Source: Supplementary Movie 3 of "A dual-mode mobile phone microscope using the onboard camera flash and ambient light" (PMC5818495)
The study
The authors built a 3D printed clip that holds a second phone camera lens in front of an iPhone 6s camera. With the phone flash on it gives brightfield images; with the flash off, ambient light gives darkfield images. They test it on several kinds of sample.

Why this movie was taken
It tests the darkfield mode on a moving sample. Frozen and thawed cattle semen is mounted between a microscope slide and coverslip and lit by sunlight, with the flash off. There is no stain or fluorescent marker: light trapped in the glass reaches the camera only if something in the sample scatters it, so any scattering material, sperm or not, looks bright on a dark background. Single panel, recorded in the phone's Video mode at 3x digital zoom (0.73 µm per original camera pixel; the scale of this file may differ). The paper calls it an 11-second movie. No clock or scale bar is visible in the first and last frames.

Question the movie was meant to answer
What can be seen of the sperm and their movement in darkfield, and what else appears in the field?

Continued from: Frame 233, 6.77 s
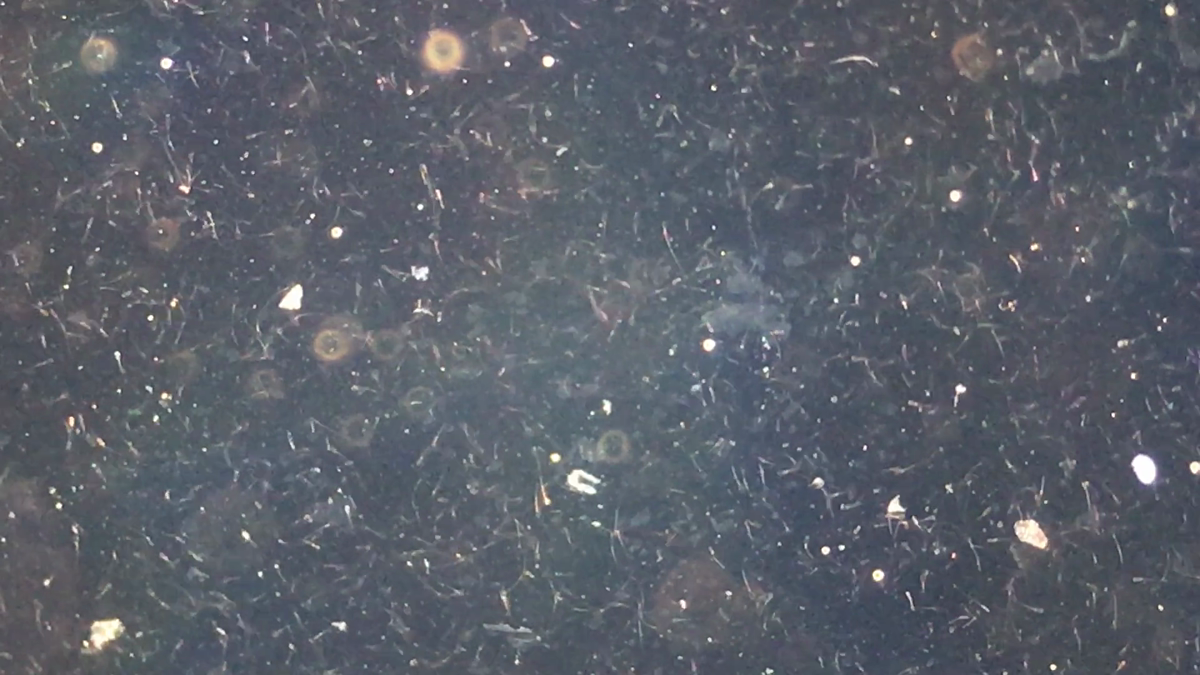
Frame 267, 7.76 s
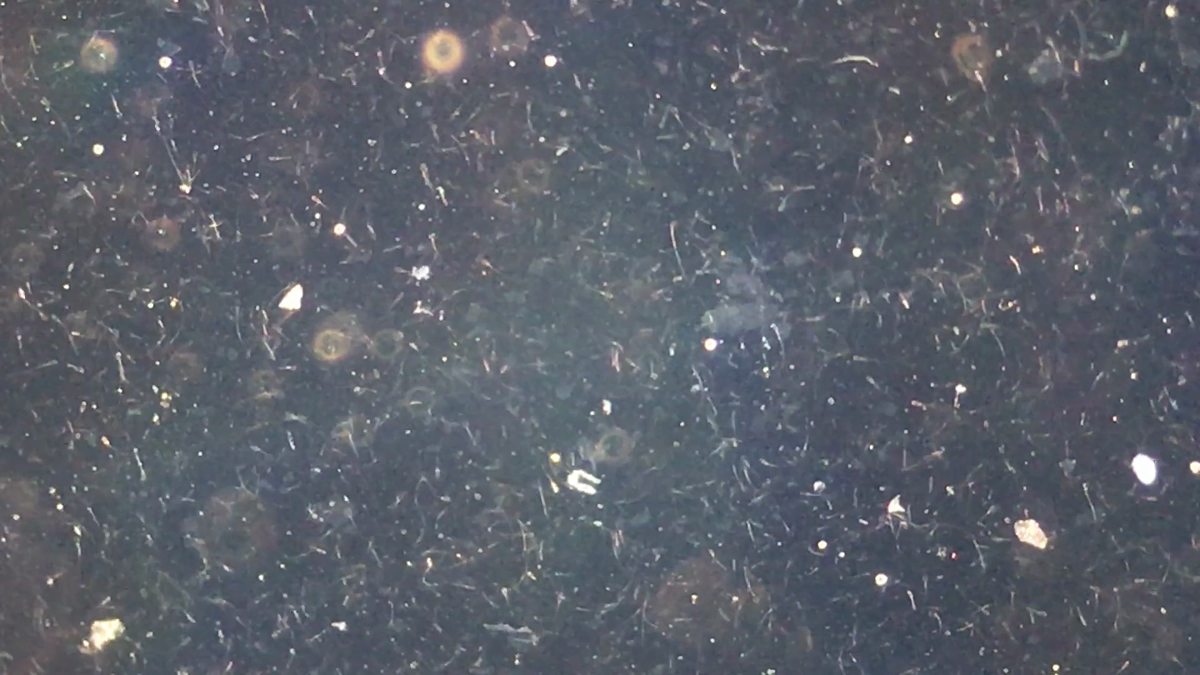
Some sperm cannot travel, and the left side offers a clear example away from the star-like cluster. A bright, broad head with a short tail below it keeps its place and its shape, while swimmers cross it: one slides past its tail and for a few images makes the tail look thicker, longer or bent. Its own tail does not beat, so it is probably a dead or immotile cell on the glass. Nearby, the crossed threads stay put throughout, while free threads around them swim on.

The lower-right pair now separates. The smaller body shifts left by most of its width early, then rises while coming part of the way back; the larger rises a little, then sinks and edges right around the middle of the interval. Well above them, another body right of centre holds still at first, then rises by most of its width. Different timing even within a close pair favours local pushing by sperm, and weakens my suggestion that a general drift had turned upward. Motility shows no visible decline.

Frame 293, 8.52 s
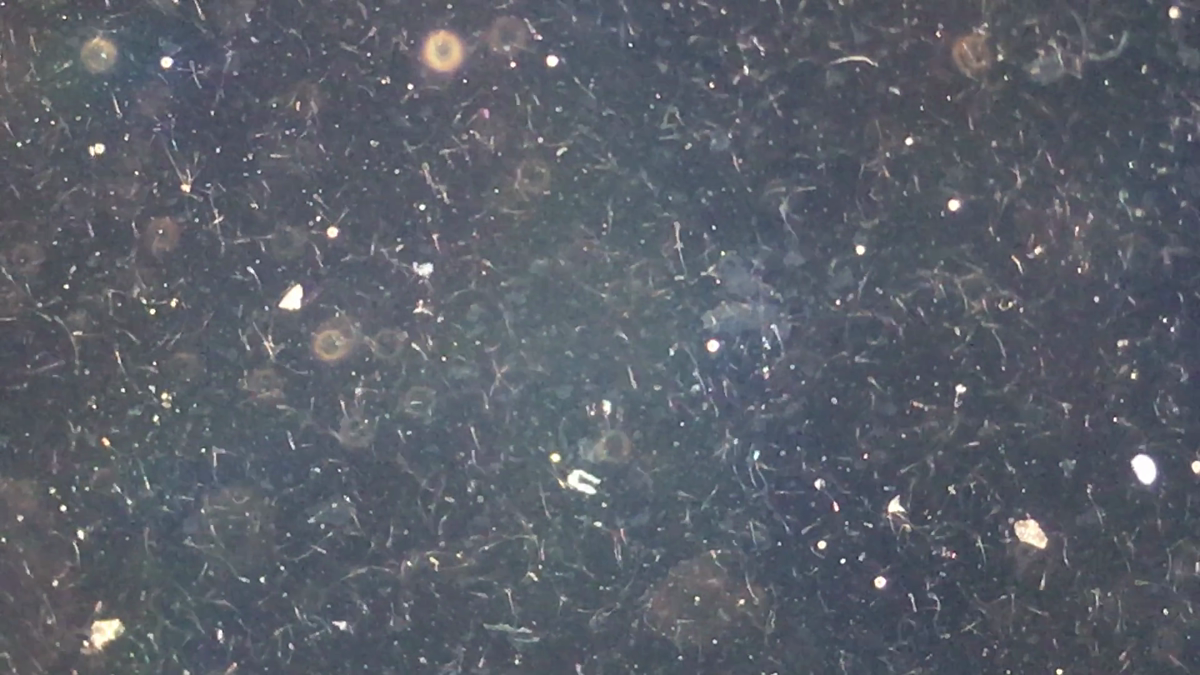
A passing sperm again moves a neighbour, this time near the triangular fragment. A swimmer reaches the round body at the fragment's upper right from below and to the right, appears to pass over or under it, and comes out on its upper-left side. As it passes, the body shifts left by over half its width, nearly all in the first 0.25 s, then slows. A paddle-shaped sperm beside it stays still, so the whole fluid did not move. One body at upper right holds still, sinks by about half its width mid-interval, then stops, partly undoing its earlier rise. Such separate, reversing movements argue against a single drift.

The bright-headed cell at left stays in place with its tail unbent, while another swimmer leaves its tail end. Its head narrows and dims toward the end, as a flattened head would if the whole cell slowly rolled or tilted; it shows no sign of beating.

Below the triangular fragment, threads rearrange early, then several meet at one point and remain together. They may be sperm caught on one another or on a granule, but overlap at different depths could look the same. Motility shows no visible decline.

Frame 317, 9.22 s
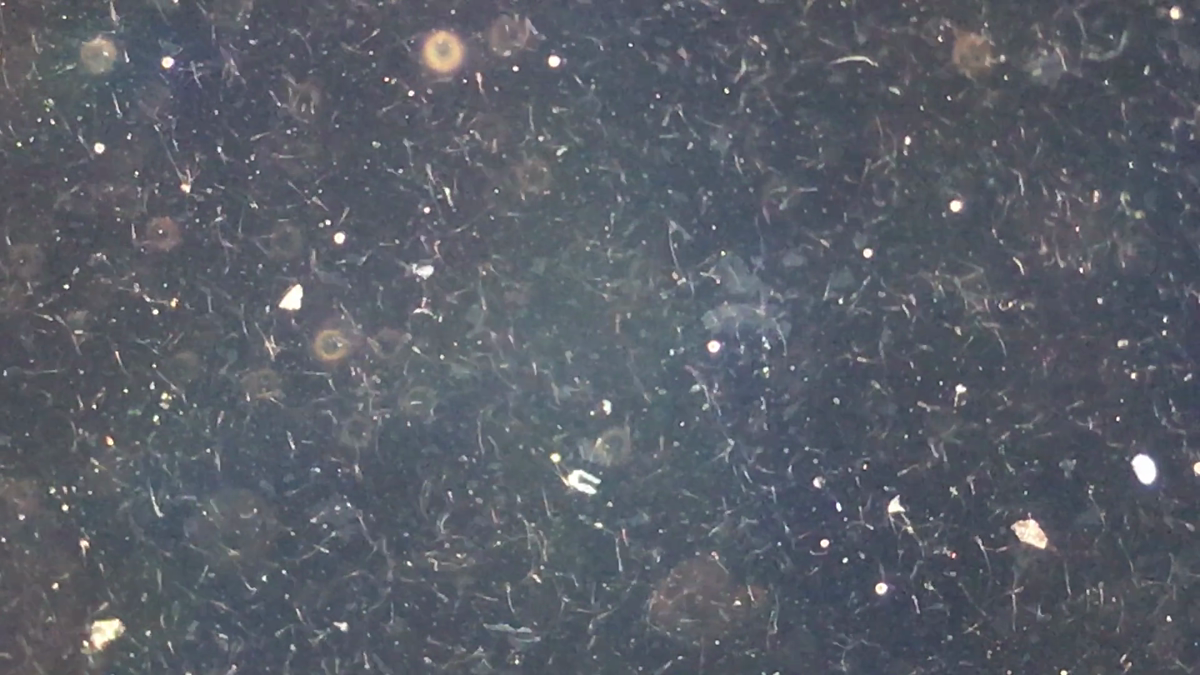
Motile sperm keep pushing the suspended bodies, and three neighbours now move together. The round body above the triangular fragment shifts right and downward by over half its width, mostly in the first 0.35 s, then nearly stops. Two smaller bodies just to its upper left go right as well, by a similar distance but steadily through the whole interval. A shared local flow probably carried all three, with an extra early push on the largest; no single swimmer can be assigned to it. Farther right, another body jumps right by most of its width early and stops, with no sperm visibly touching it, while the larger of the lower-right pair sinks in small steps.

Below the triangular fragment, the threads that had met stay together throughout, with only small changes in their arms. This favours sperm caught on one another or on a granule over a chance crossing of free swimmers, though overlapping immotile cells could look the same. Swimmers nearby keep passing, so motility shows no visible decline.

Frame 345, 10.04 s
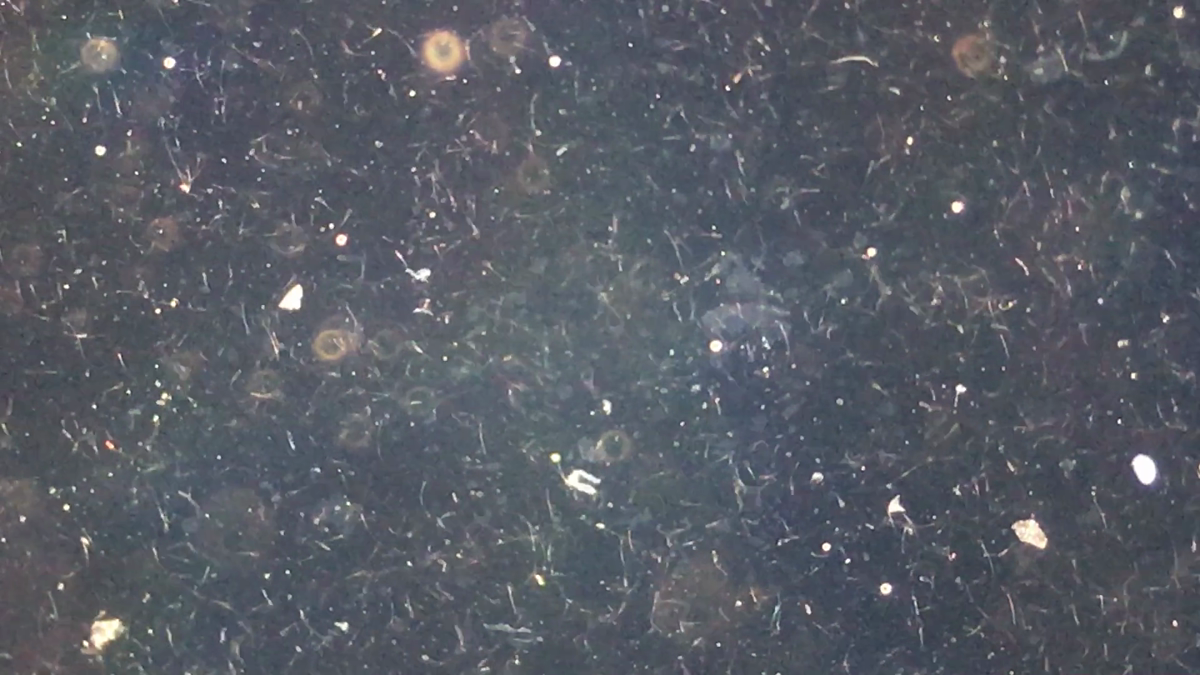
The sperm caught together below the triangular fragment stay together. Their bright threads tilt from a crossing to nearly side by side, without leaving the spot, and from about 9.5 s a faint fan beside them changes in every image. That is what a beating tail would give, so a live cell has probably joined or become caught in a group that was quiet before.

To the right of the triangular fragment a soft, irregular fragment slowly turns in place, unlike the angular ones on the glass. From about 9.5 s a single thread lies end-on to its left arm, with the broad end outward, and turns with it, brightening sharply near the end as its angle to the light changes. A sperm has probably stuck to it by its tail, though how it arrived is not clear. By contrast, the star-like cluster at upper left keeps its core and long arm.

Nearly all clear suspended bodies edge right while the angular fragments stay fixed, so weak rightward drift accounts for part of their movement. Local pushing probably adds the rest, since the amounts differ: the larger of the lower-right pair travels farther than most, while the round body above the triangular fragment slows and almost stops. Motility continues with no visible loss.

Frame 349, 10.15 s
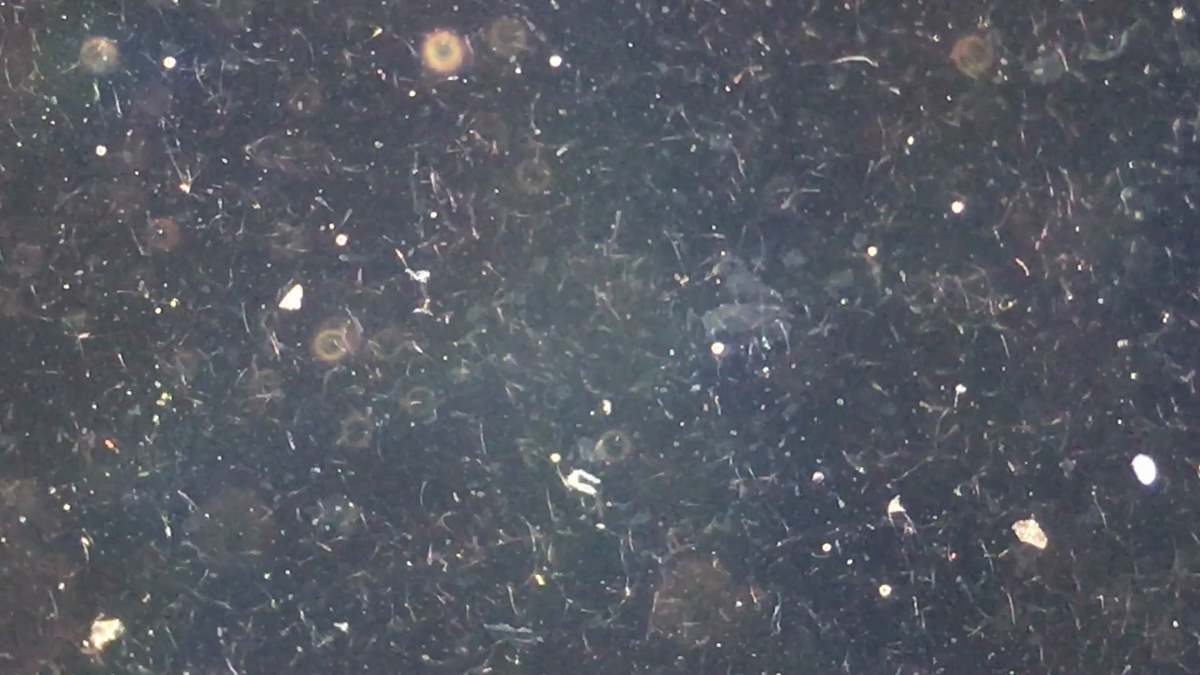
Sperm flagella change shape much faster than the suspended bodies travel, and this tenth of a second separates the two. On the right side, a faint thread just below a round body changes length and angle in each image, then again slants down and away from it at the end. This could be one beating tail returning to a similar phase, or different swimmers passing. Swimmers in this movie rock from side to side at roughly 12-15 cycles per second, so one or two strokes would fit here, with only two or three images per stroke. In other work sex-sorted bull sperm heads cross their path about 12 times a second, and flagella can beat near 25 Hz [PMC6199306]; rates that fast would be read too low here.

The round body itself barely moves, perhaps because back-and-forth tail strokes largely cancel or the sperm lies at another depth. One body right of centre shifts slightly right and down; the others hardly move. The interval is too short to test the rightward drift.

The club-shaped thread and the short curved thread above it keep their places and shapes among changing neighbours, still fitting immotile or stuck cells. Motility persists near the movie's end.

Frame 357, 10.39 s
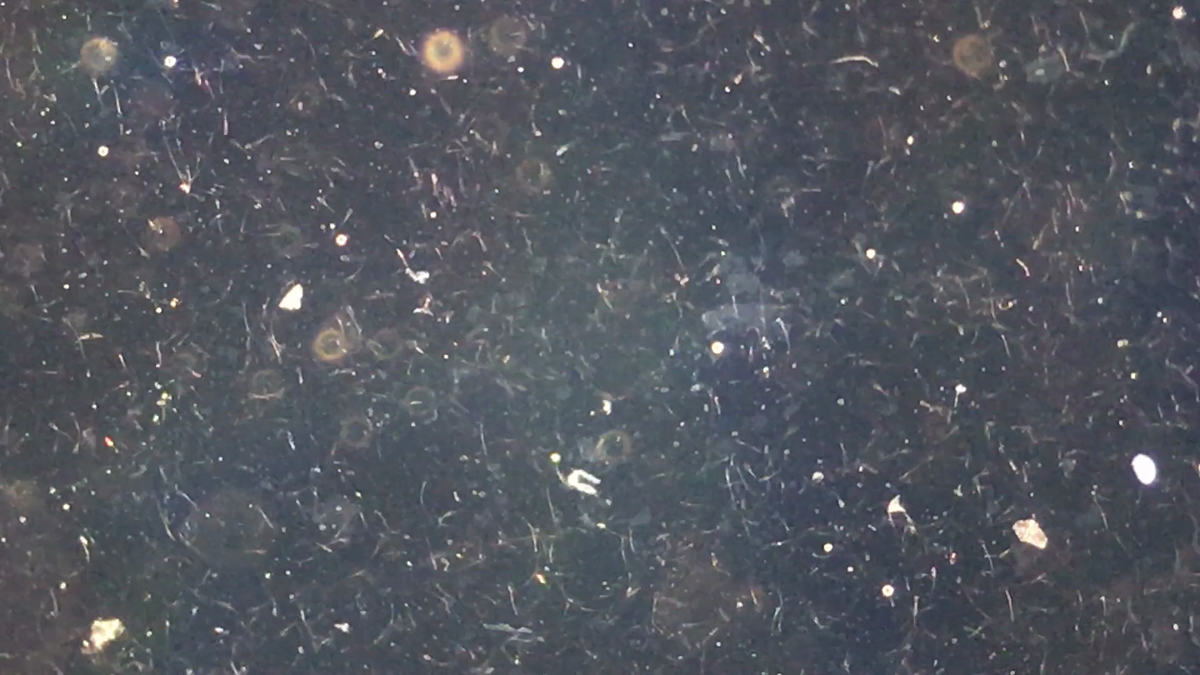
A swimming sperm shows how its flattened head scatters light. Just below the star-like cluster it comes down toward a hazy disc as a short thread, brightens sharply about 0.15 s into the interval, turns broad and dim, narrows and brightens again, and moves on over the disc. Rolling of the flat head between edge-on and face-on would do this, and its tail bends behind it as it turns. The cluster itself keeps its core and long arm.

At the far left, roughly level with the triangular fragment, a small bright core holds its position while the bright thread beside it changes from a wedge to a branched shape and ends as a single, nearly horizontal streak. This may be a cell held in place and still beating or rolling, though crossing swimmers could add to it; the thin arms a little above it do not move.

The suspended bodies mostly creep right by a fraction of their width, the larger of the lower-right pair farthest, while one at upper right slips slightly left and down. The one above the triangular fragment has stopped altogether, so it has probably stuck to the glass. Weak drift plus local pushing still fits the rest. Motility persists.

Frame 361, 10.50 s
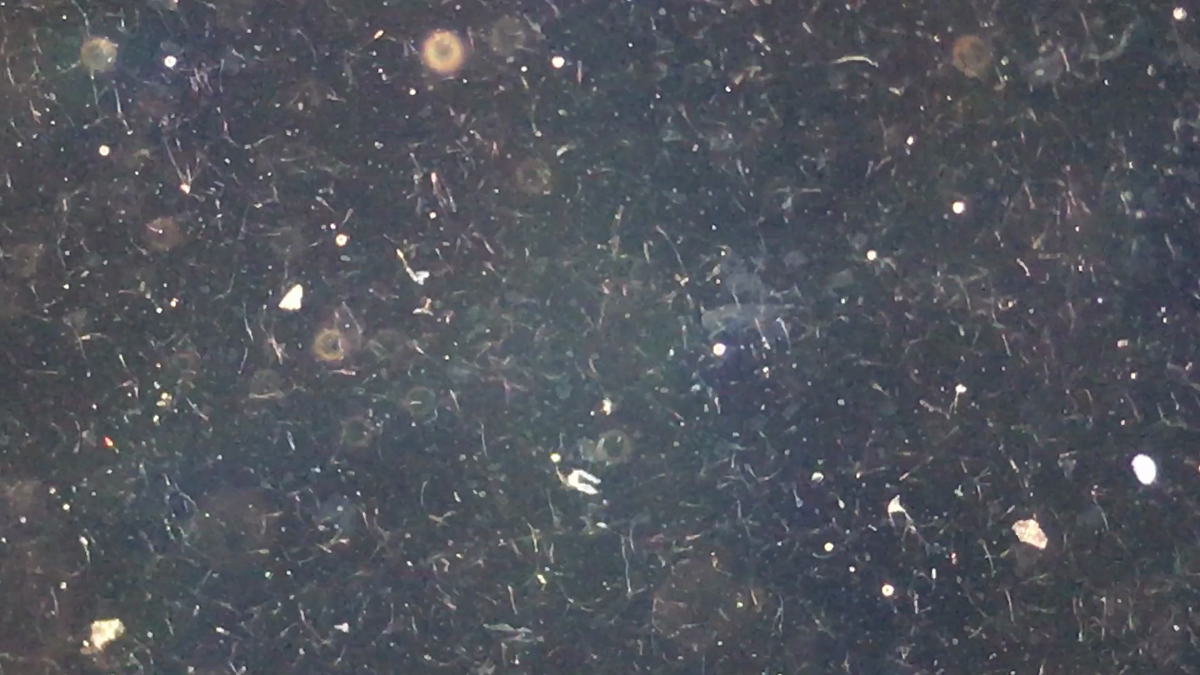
Sperm flagella again change on a much shorter timescale than the bodies around them. Just below the bright U-shaped fragment near the centre, a swimmer moving away from the fragment looks different in every image: a dim smear, a bright straight thread, a smear again, a split thread, then a bent one. This is what a rolling, beating cell gives when only two or three images fall in each stroke, and its overall position advances only a little meanwhile. Granules beside it keep their places, so it is the cell and not the view that changes.

At far left, the nearly horizontal streak keeps its place and only its outer end alters, so beating there is not certain.

The suspended bodies hardly move, so this interval says nothing more about drift. The club-shaped thread and bright arc stay still, and motility remains without visible decline.

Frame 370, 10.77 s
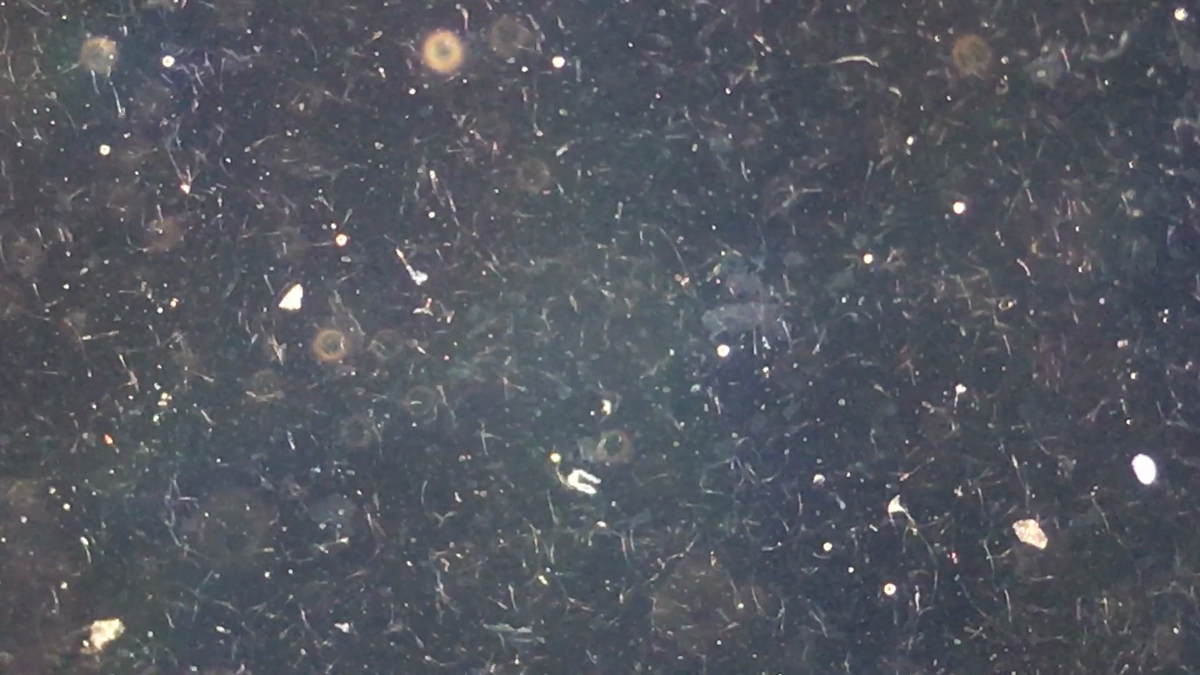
Sperm still push their neighbours locally and in opposite directions. The round body just right of centre barely moves at first, then shifts right by under half its width in the last 0.1 s, while one farther to the upper right slips left and down by about a third of its width each way. Most others hardly move, so weak rightward drift alone cannot explain these shifts.

Flagella keep changing faster. The swimmer below the U-shaped fragment carries on away from it, still broken into short segments of changing shape and fainter by the end. A tail bending and rolling while the cell advances, or sinks from focus, is the likely reason.

The bright arc and the star-like cluster's core stay fixed. Scattered light continues to reveal a mixture of active and apparently immotile or stuck sperm, with no visible loss of motility. Individual swimmers can be followed from image to image, but stillness is not proof of death.

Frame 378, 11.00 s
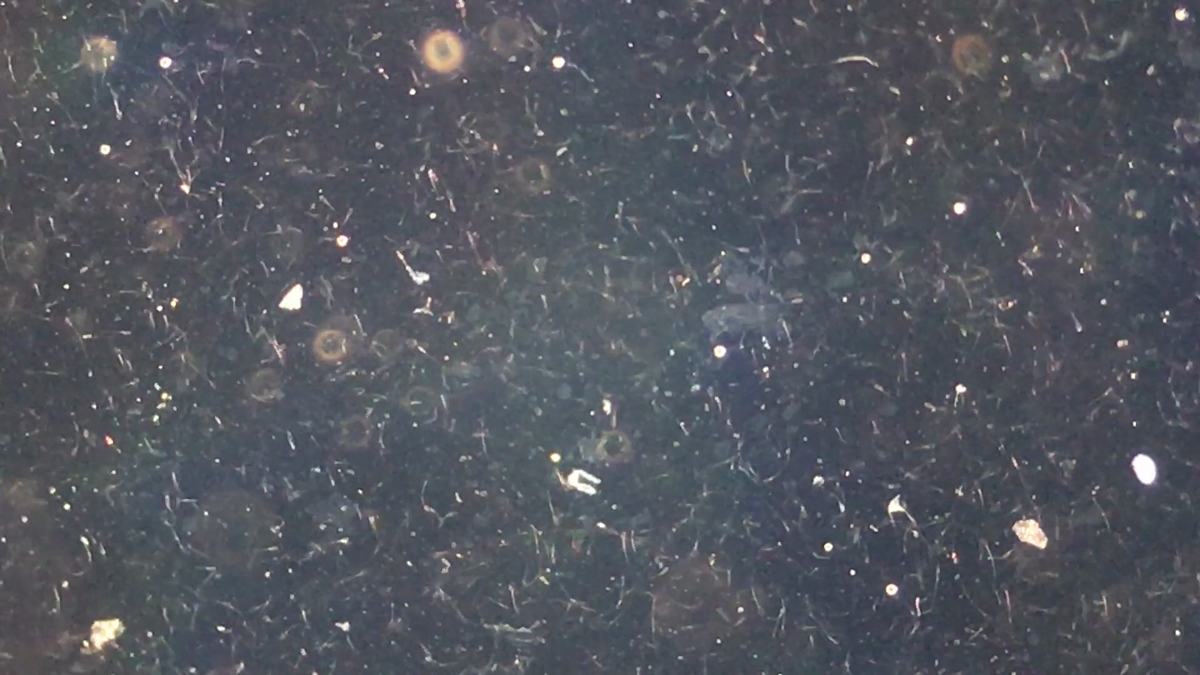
Sperm still apply small, separate forces to their neighbours at the end of the movie. The round body just right of centre slips back left in small steps, undoing most of its last rightward shift. One to its upper right also goes left, and the larger of the lower-right pair edges right. All move by only a fraction of their width, too little to rank swimmer forces against weak drift.

Below the triangular fragment, the short, splayed group of threads holds its place throughout, while an arm beside it changes length and angle. This fits cells held together there with at least one still beating. The short straight thread farther below keeps its shape, fitting an immotile or stuck cell. Left of the U-shaped fragment, a short thread crosses a longer one in the last 0.1 s, either a passing swimmer or a tail at another depth. Motility persists to the end without visible decline.

